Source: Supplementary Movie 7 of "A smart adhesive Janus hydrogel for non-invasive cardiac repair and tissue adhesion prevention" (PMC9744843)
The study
The authors make a two-layer hydrogel patch for the heart after myocardial infarction, and test it with cultured cells and in rats. The lower, sticky and ion-conducting layer is called CPAMC; it contains aldehyde cellulose, polyethylenimine, acrylic acid, a sulfonate salt (MASEP) and caffeic acid.

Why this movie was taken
It is part of the cell culture tests of CPAMC. Primary cardiomyocytes from 2-day-old Sprague-Dawley rats were seeded on CPAMC hydrogel and filmed after different times in culture. No fluorescent marker is described for this movie; colours appear to be those of ordinary light imaging. Clips follow one another and carry printed culture ages: the first is a microscope view labelled "4days", the last a whole-sample view in a dish over a ruler labelled "7days 8X". The text also mentions day 6. The meaning of "8X" (playback speed or magnification) is not stated. Beating videos were captured at 20 frames per second; playback speed and a microscope scale are not given.

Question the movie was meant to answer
Is there any movement of the cell-seeded hydrogel, and does it differ between culture times?

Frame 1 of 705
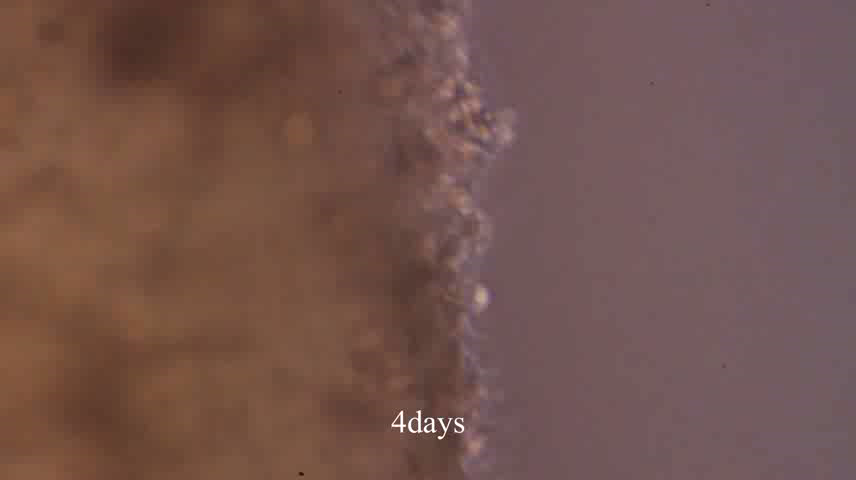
Neonatal rat cardiomyocytes have been living for four days on CPAMC, a soft, sticky, ion-conducting gel, and the clip looks along the gel's margin. Rounded, light-refracting bodies crowd that margin in clumps, some protruding into the clear medium; they are probably cells and cell aggregates, although without a label rough gel or debris could look similar. The thick gel behind them blurs and absorbs the light, so any cells inside or on top of it cannot be resolved.

In culture, such cells are known to beat on their own: membrane depolarisation lets calcium in, this triggers a larger release from the sarcoplasmic reticulum, and the myofibrils shorten. Gap junctions pass the excitation between touching cells, and adhesions transmit their pull to the substrate. The gel would therefore move visibly only if enough cells are attached, mature and contracting together to overcome its stiffness. The authors' ion-conducting chemistry may help separate clusters synchronise, but that is a hypothesis here.

The film tests whether this margin moves rhythmically, and whether the movement changes with culture age. A single still cannot show beating, so for now it establishes only a densely populated-looking edge at day 4, whose position serves as the reference for any later displacement.

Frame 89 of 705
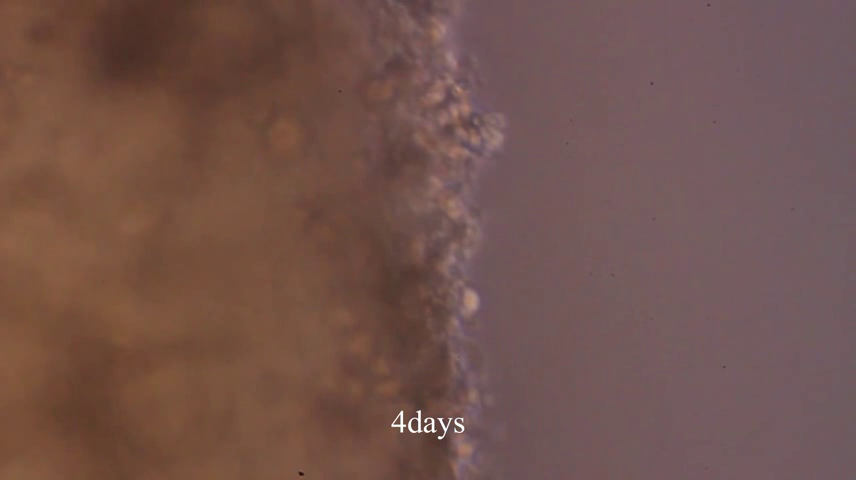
At day 4 the cell-laden gel already beats, in brief separate strokes. The clip opens with the margin pushed toward the medium, and by frame 11 it has slid back by about half the width of its bright rounded body. It then rests until about frame 57, when a second stroke carries it first a little along its own edge and then outward again, by the same amount near frame 63. It is back by about frame 71 and rests through frame 89. The crowded edge and the gel behind it move outward together and the clumps keep their arrangement, so the gel is carried largely as one piece rather than cells crawling or twitching separately.

Specks fixed in the optics stay put, so the image itself has not shifted. A short stroke of about 14 frames, a return to the same place and a long pause suit attached cardiomyocytes shortening together, relaxing and letting an elastic gel recoil. The withdrawn position is the resting one, so cells pulling elsewhere probably push or tilt this margin outward. Dish disturbance or fluid motion is not excluded, and whether gap junctions or the conducting gel synchronise the cells remains unclear.

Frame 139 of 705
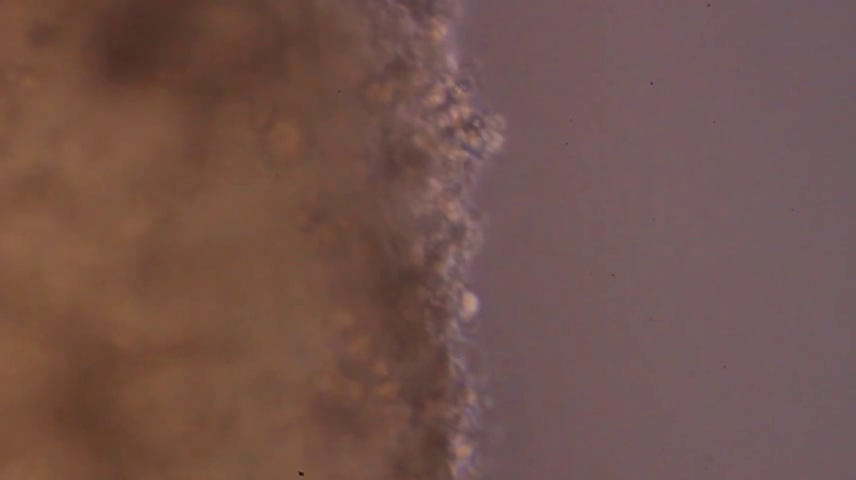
The cell-laden gel gives another full stroke and recovers, which strengthens the case for beating at day 4. After resting since the last beat, the margin starts to move about frame 105, reaches its furthest point toward the medium near frames 109 to 111 and is back by about frame 117. It then stays at rest, apart from slight jitter, through frame 139. The excursion is again about half the bright body's width outward, with the same small shift along the edge coming first. The body and neighbouring clumps move together while specks in the optics stay still, so the gel is again carried mostly as a unit.

Nearly identical size, path and duration argue against drift, cell migration or a chance knock, and fit much the same group of cardiomyocytes contracting each time on a gel that recoils as they relax. This peak follows the last by roughly 48 frames, while the one before came about 60 frames after the stroke that opened the clip. The rhythm is therefore slow and somewhat irregular, as an unsteady spontaneous pacemaker might make it. Passive rocking by an outside disturbance is still not formally excluded.

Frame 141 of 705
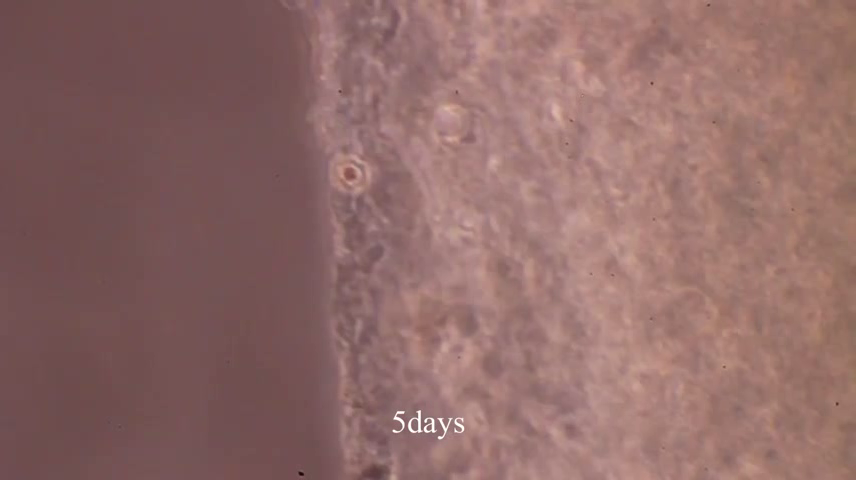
The culture is now five days old, and the film has cut to another stretch of cell-seeded gel, so the abrupt change is a jump of about a day and not something the cells did. This margin is smoother, with a narrow, irregular band along it and far fewer clumps protruding into the medium. One ringed, refractile body sits at the edge and a paler round one lies further in; they may be rounded cells, but bubbles or debris are possible.

In other cultures, neonatal cardiomyocytes spend these days flattening, aligning myofibrils and building gap junctions, which strengthens and coordinates their beat. The smoother edge could reflect spreading, or loss of loose cells at a medium change, but a different place, focus or gel thickness would explain it equally well.

No day 5 movement can be judged yet. The ringed body gives a good marker for whether this gel is pulled rhythmically, as it appeared to be at day 4.

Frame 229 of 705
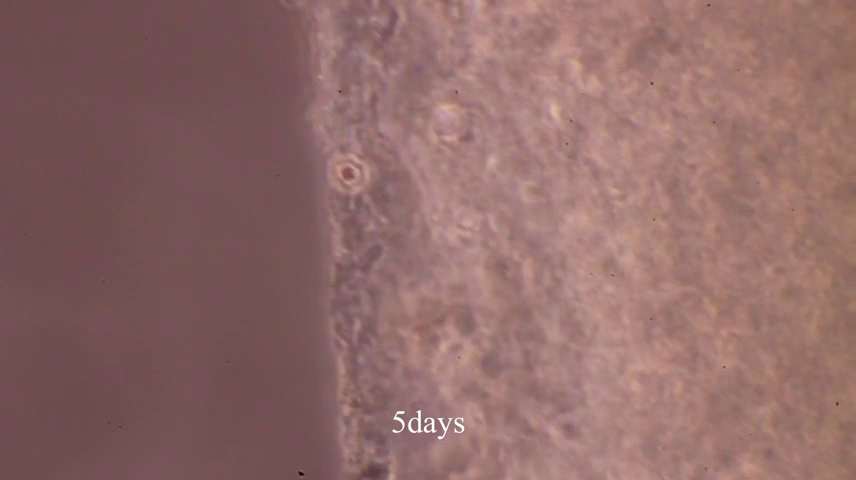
At day 5 the cell-seeded gel beats in small, quick, regular strokes. The ringed body at its margin swings through about a sixth of its own width once every 15 or so movie frames, six times by frame 229. Each cycle starts with a quick pull into the gel and slightly along the edge, near frames 151, 165, 179, 195, 209 and 223. The body then swings back past its starting place toward the medium, returns and pauses for a few frames. The rounder body and the gel far behind it move by almost the same amount while specks in the optics stay put, so this whole stretch is carried as one piece. No cell visibly shortens, spreads or migrates.

A steady period with a fast stroke, an overshoot and a pause suits paced, coupled cardiomyocytes tugging an elastic gel better than random vibration or drifting medium. Because the field barely deforms, the cells that move it may lie partly out of view. The strokes are a little smaller than at day 4 and come three to four times as often. This does not show weaker or more excitable cells, because this is another stretch of gel and it may be thicker or better anchored.

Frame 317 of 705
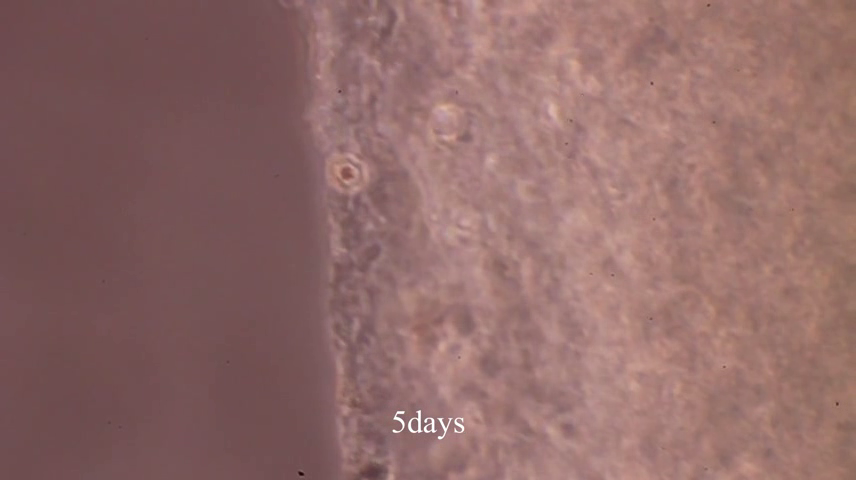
The day 5 gel keeps beating at the same steady pace, with six more strokes by frame 317 and no sign of growing stronger. The ringed body is pulled into the gel near frames 239, 253, 267, 283, 297 and 313, and a few frames after each pull it swings out past its resting place toward the medium, for example at frames 243, 287 and 317. Each full swing is still about a sixth of its width. The paler body deeper in the gel follows in step while specks in the optics stay fixed, so the gel itself is moving, and neither body changes shape or crawls.

The unchanged period over twelve strokes points to one dominant pacemaker, or to cells so well coupled that they fire as one. The outward overshoot probably reflects a stretched gel, and the medium moving with it, springing back before settling. Repeated return along the same path makes slow swelling or migration an unlikely explanation. A steady mechanical vibration is harder to exclude, because no individual cell can be seen shortening.

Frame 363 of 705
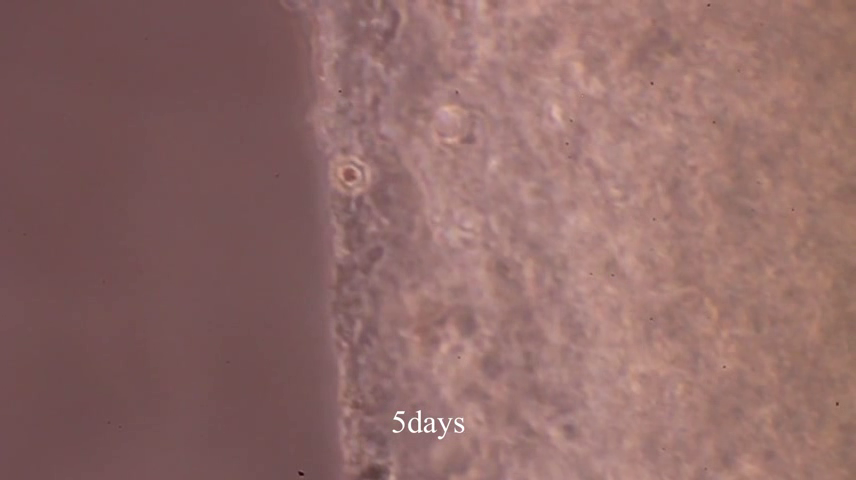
The day 5 gel continues its regular to-and-fro, as a rhythmically contracting cardiomyocyte population would produce. The ringed body at the margin is pulled into the gel near frames 327, 341 and 357, and swings out toward the medium near frames 331, 347 and 361. Each swing is about a sixth of its width and slightly oblique to the edge. The deeper round body moves in step while optical specks stay fixed, so the cells probably pull this stretch of gel together and it recoils as they relax.

The cycle is still one per 15 or so movie frames, now over fifteen strokes. If the movie plays in real time at 20 frames per second, that would be about 80 beats per minute, slower than the 129 per minute measured in confluent three-day neonatal rat cultures [PMC3440323], but playback speed is unknown. Such regularity makes random disturbance unlikely, yet steady vibration remains possible because no individual cell visibly shortens.

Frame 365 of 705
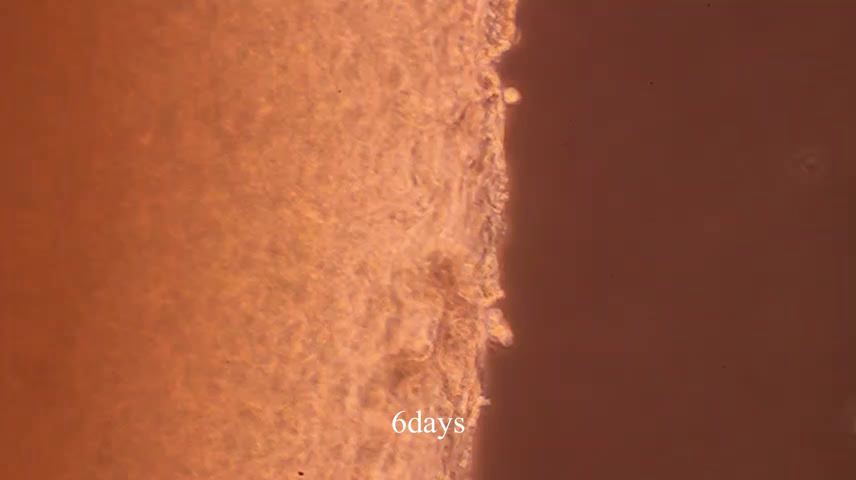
The cell-seeded gel has now been in culture for six days, and the film has cut to another stretch of margin, so the reversed orientation and new texture are not a cell response. Small refractile bodies again crowd this edge: one round body and a larger lobed clump protrude into the medium, and a darker, denser patch lies in the gel just behind the clump. These are probably cardiomyocytes and aggregates still attached at day 6, although gel fragments could look alike and nothing here shows whether they are alive.

This rougher edge weakens the idea that day 5's smoothness reflected progressive spreading; variation between places along the gel is a simpler explanation. In other cultures, further days bring stronger sarcomeres and cell coupling, so larger shared pulls are possible, but no day 6 movement can be judged yet. The protruding bodies and the denser patch will show whether edge and interior move together.

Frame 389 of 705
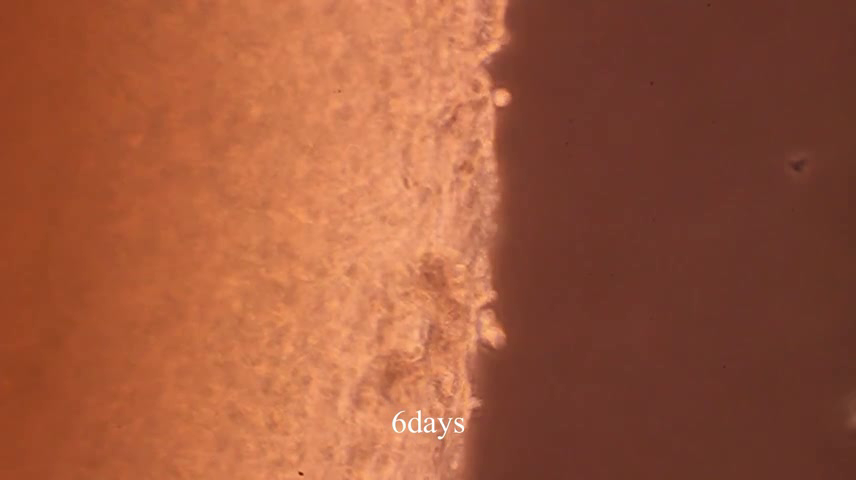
At day 6 the cell-seeded gel makes its largest excursion so far, as it would if many attached cardiomyocytes contracted nearly together. The margin is almost still through frame 373, then withdraws sharply by about four to five round-body widths by frame 381. By frame 389 it has recovered all but about half a width. This rest, rapid pull and recoil resembles a twitch. The round body, lobed clump and denser patch keep their spacing, so the gel moves largely as one piece. It also tilts or shifts in depth: the round body becomes a ring through defocus, not swelling.

Stronger myofibrils and wider coupling could explain the larger pull, but a freer or thinner edge could too. Particles in the medium are also swept inward and back, on a slightly different path from the gel. The gel probably drags fluid with it, although sloshing medium or a disturbed dish could move both. One excursion cannot establish a rhythm, and no individual cell is seen shortening.

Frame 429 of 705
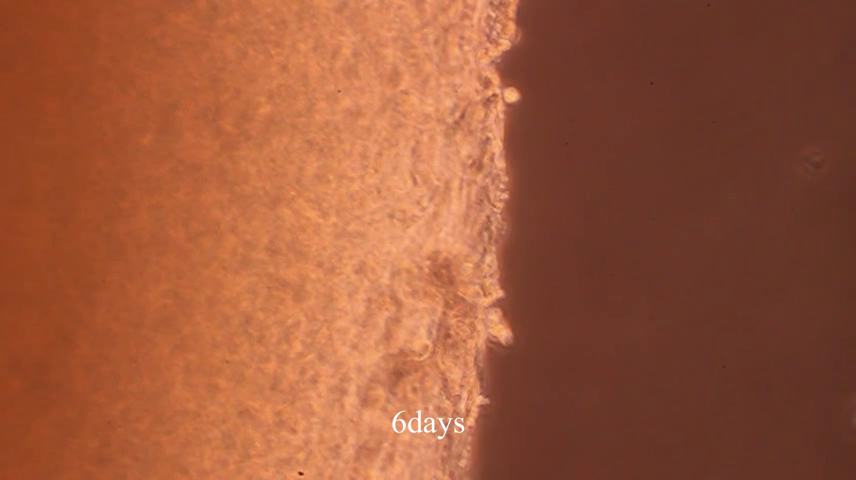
The day 6 gel finishes relaxing and then rests, with no second large pull. The round body and lobed clump move back toward the medium by about half the round body's width, mostly by frame 402, then barely shift through frame 429. This recovers about what was still missing, so the gel has returned close to its starting position. The margin also sharpens as the gel settles back into focus. A fast first recoil with a slow finish fits a viscoelastic gel released from load.

If cardiomyocytes caused the pull, this quiet stretch means they are not repeating it at the roughly 15-frame spacing seen at day 5; they may beat slowly or irregularly, or many may join only occasionally. A disturbed dish now competes more strongly, because the particle in the medium drifts outward further than the gel, also slowing, and leaves focus. A repeat of the same excursion would favour beating.

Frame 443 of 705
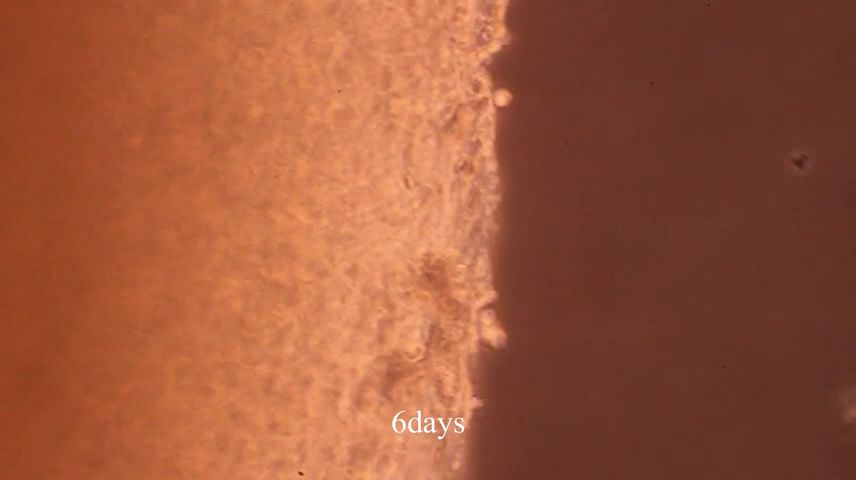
The day 6 gel gives a second large twitch that closely repeats the first, as attached cardiomyocytes probably contract together again after a rest. From frame 429 the margin withdraws so fast that it smears at frame 431, reaches about four to five round-body widths by frame 434 and stays there through frame 436. It then recoils, with only about half a width left to recover at frame 443. The round body, lobed clump and denser patch keep their spacing, so the gel again moves as one piece. It also shifts in depth, because the round body becomes a ring while the denser patch sharpens.

The matching size, direction and recovery make a chance dish disturbance, which I favoured more last time, less likely. With peaks about 55 frames apart, this stretch twitches less often but far more strongly than day 5's. The particle in the medium again sweeps inward and back along its own path, probably dragged by fluid the gel displaces. Two events suggest a rhythm without proving one, and external periodic motion remains possible.

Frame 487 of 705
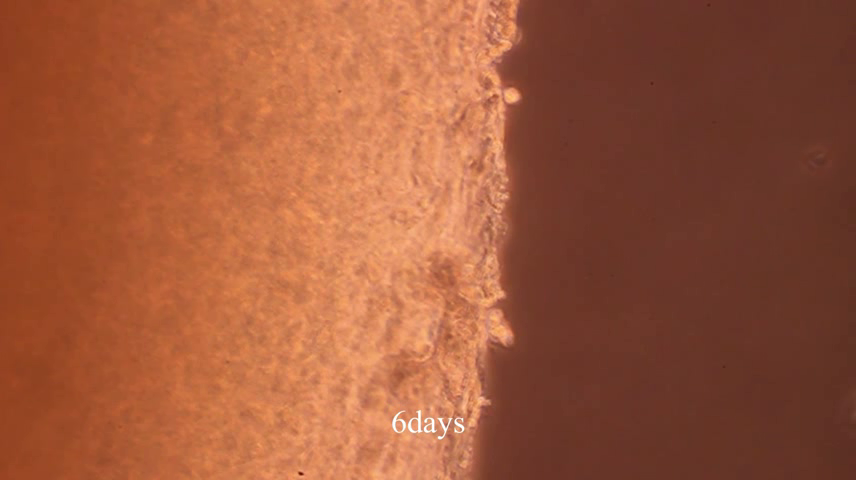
The day 6 gel finishes relaxing from its second twitch and rests again, following the same course as after the first. The round body and lobed clump move outward together by about half the round body's width, mostly by frame 458, then creep only slightly through frame 487 as the margin returns to focus. This slowing tail is what a viscoelastic gel should show once attached cardiomyocytes stop pulling. The particle in the medium again drifts further out than the gel, slows with it and blurs, so dragged fluid remains a reasonable explanation.

No cluster twitches separately during the rest, so the large pulls look nearly all-or-none, perhaps because cells fire together or because small local forces cannot deform the gel. About 52 frames have passed since the last peak, so a third pull is roughly due but has not begun. Its timing will test whether this is a steady rhythm or just two similar events, though steadiness alone would not exclude an external periodic cause.

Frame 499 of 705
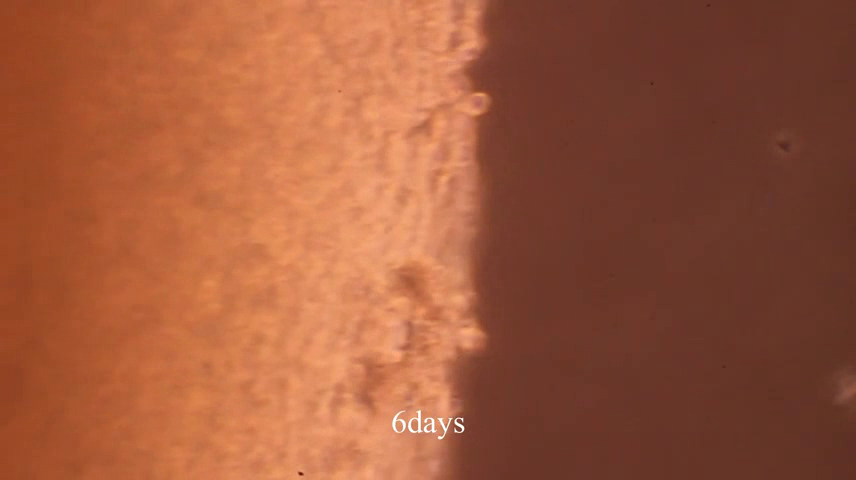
The day 6 gel twitches a third time, about when the earlier interval predicted, as a paced population of cardiomyocytes would make it do. From rest at frame 487 the margin is already smeared by its speed at frame 489. It reaches its deepest point around frames 493 to 495, again four to five round-body widths inward, and by frame 499 has recoiled just over halfway. Peaks now fall roughly 55 and 59 frames apart with similar size, so this is a slow, fairly regular rhythm.

The round body, lobed clump and denser patch withdraw nearly together, with no visible wave along the edge. Probably pacemaker-like cells fire and excitation spreads through coupled neighbours faster than this sampling can follow; whether the conducting gel helps is untested. The same shift in depth recurs, suggesting that the gel bends or lifts with each pull. A rhythmic outside disturbance remains possible, but the quick pull, brief hold and slower release suit a muscle twitch better than smooth rocking.

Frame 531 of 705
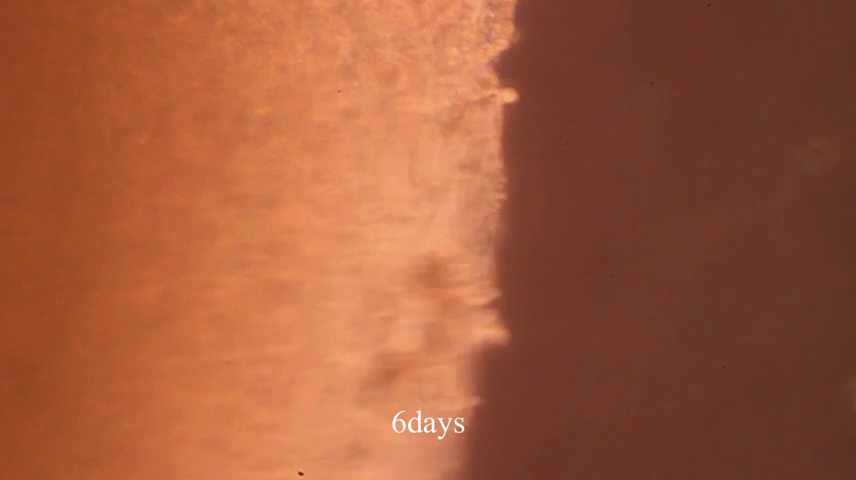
The day 6 gel completes its recoil and rests only briefly before a fourth pull begins, as if the attached cardiomyocytes fired earlier this time. The margin regains most of its position by frame 504, then creeps outward by less than half the round body's width through frame 526, the same slowing tail as before. By frame 531 the gel's interior and lower margin are streaked inward, while the round body has hardly left its resting place, so this frame catches the start of the pull, not its peak.

Pull onsets are now roughly 57, then 42 frames apart, so the rhythm is less regular than I suggested. Variable pacemaker firing or changing excitation between coupled cells could do this, and it fits a fixed-rate external drive less well. The end nearest the round body is less smeared than the rest. Contraction might begin elsewhere and spread, but line-by-line camera readout could produce the same gradient.

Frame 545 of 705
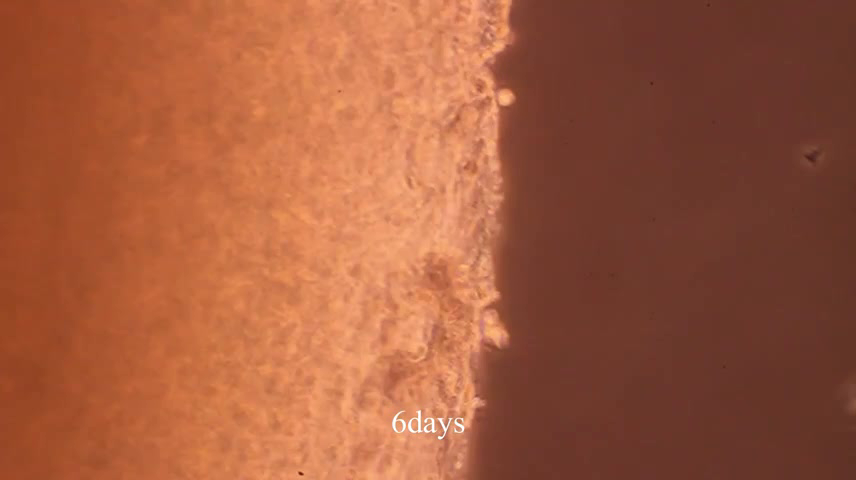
The day 6 gel completes a fourth full-sized twitch despite the shorter rest, so the attached cardiomyocytes have probably recovered enough excitability and releasable calcium to contract as strongly again. The round body, almost at rest at frame 531, is already near its deepest point by frame 533, again four to five of its own widths inward. It holds there through about frame 537, is roughly a third of the way back at frame 540 and has only about a third of a width left to recover at frame 545.

Peaks now lie roughly 55, 59 and 41 frames apart. Unequal spacing with nearly equal size favours an all-or-none response of much the same cells each time, triggered by an irregular pacemaker, over differing numbers joining in. The round-body end catches up within two frames, so any spread of contraction along the edge is too brief to resolve here. Uneven external knocks are not formally excluded, but would have to reproduce this size and time course four times.

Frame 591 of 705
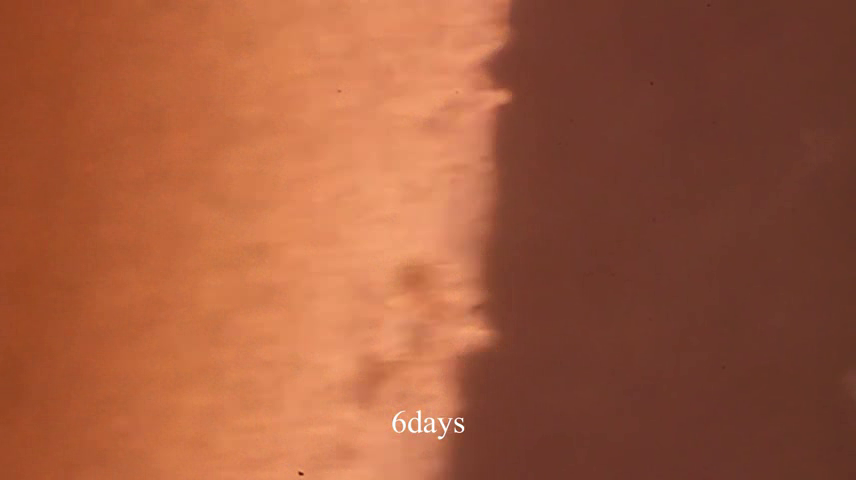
The attached cardiomyocytes have probably just fired a fifth time, after the gel finished relaxing and rested for about its usual period. Following the fourth twitch, the round body creeps outward by roughly a third of its width, mostly by frame 560, then stays put through frame 583, with no cluster twitching separately. By frame 591 the whole margin is streaked inward and the denser patch has already moved about one and a half round-body widths. The gel is therefore still accelerating inward, and its peak is yet to come.

Pull onsets are now about 57, 42 and 60 frames apart, so the rhythm looks fairly regular with one early beat rather than generally erratic. The normal-length pause after that beat would suit a pacemaker that it reset, though a few dropped movie frames could also shorten one interval. The round-body end again lags the lobed clump, but camera readout could still create that gradient.

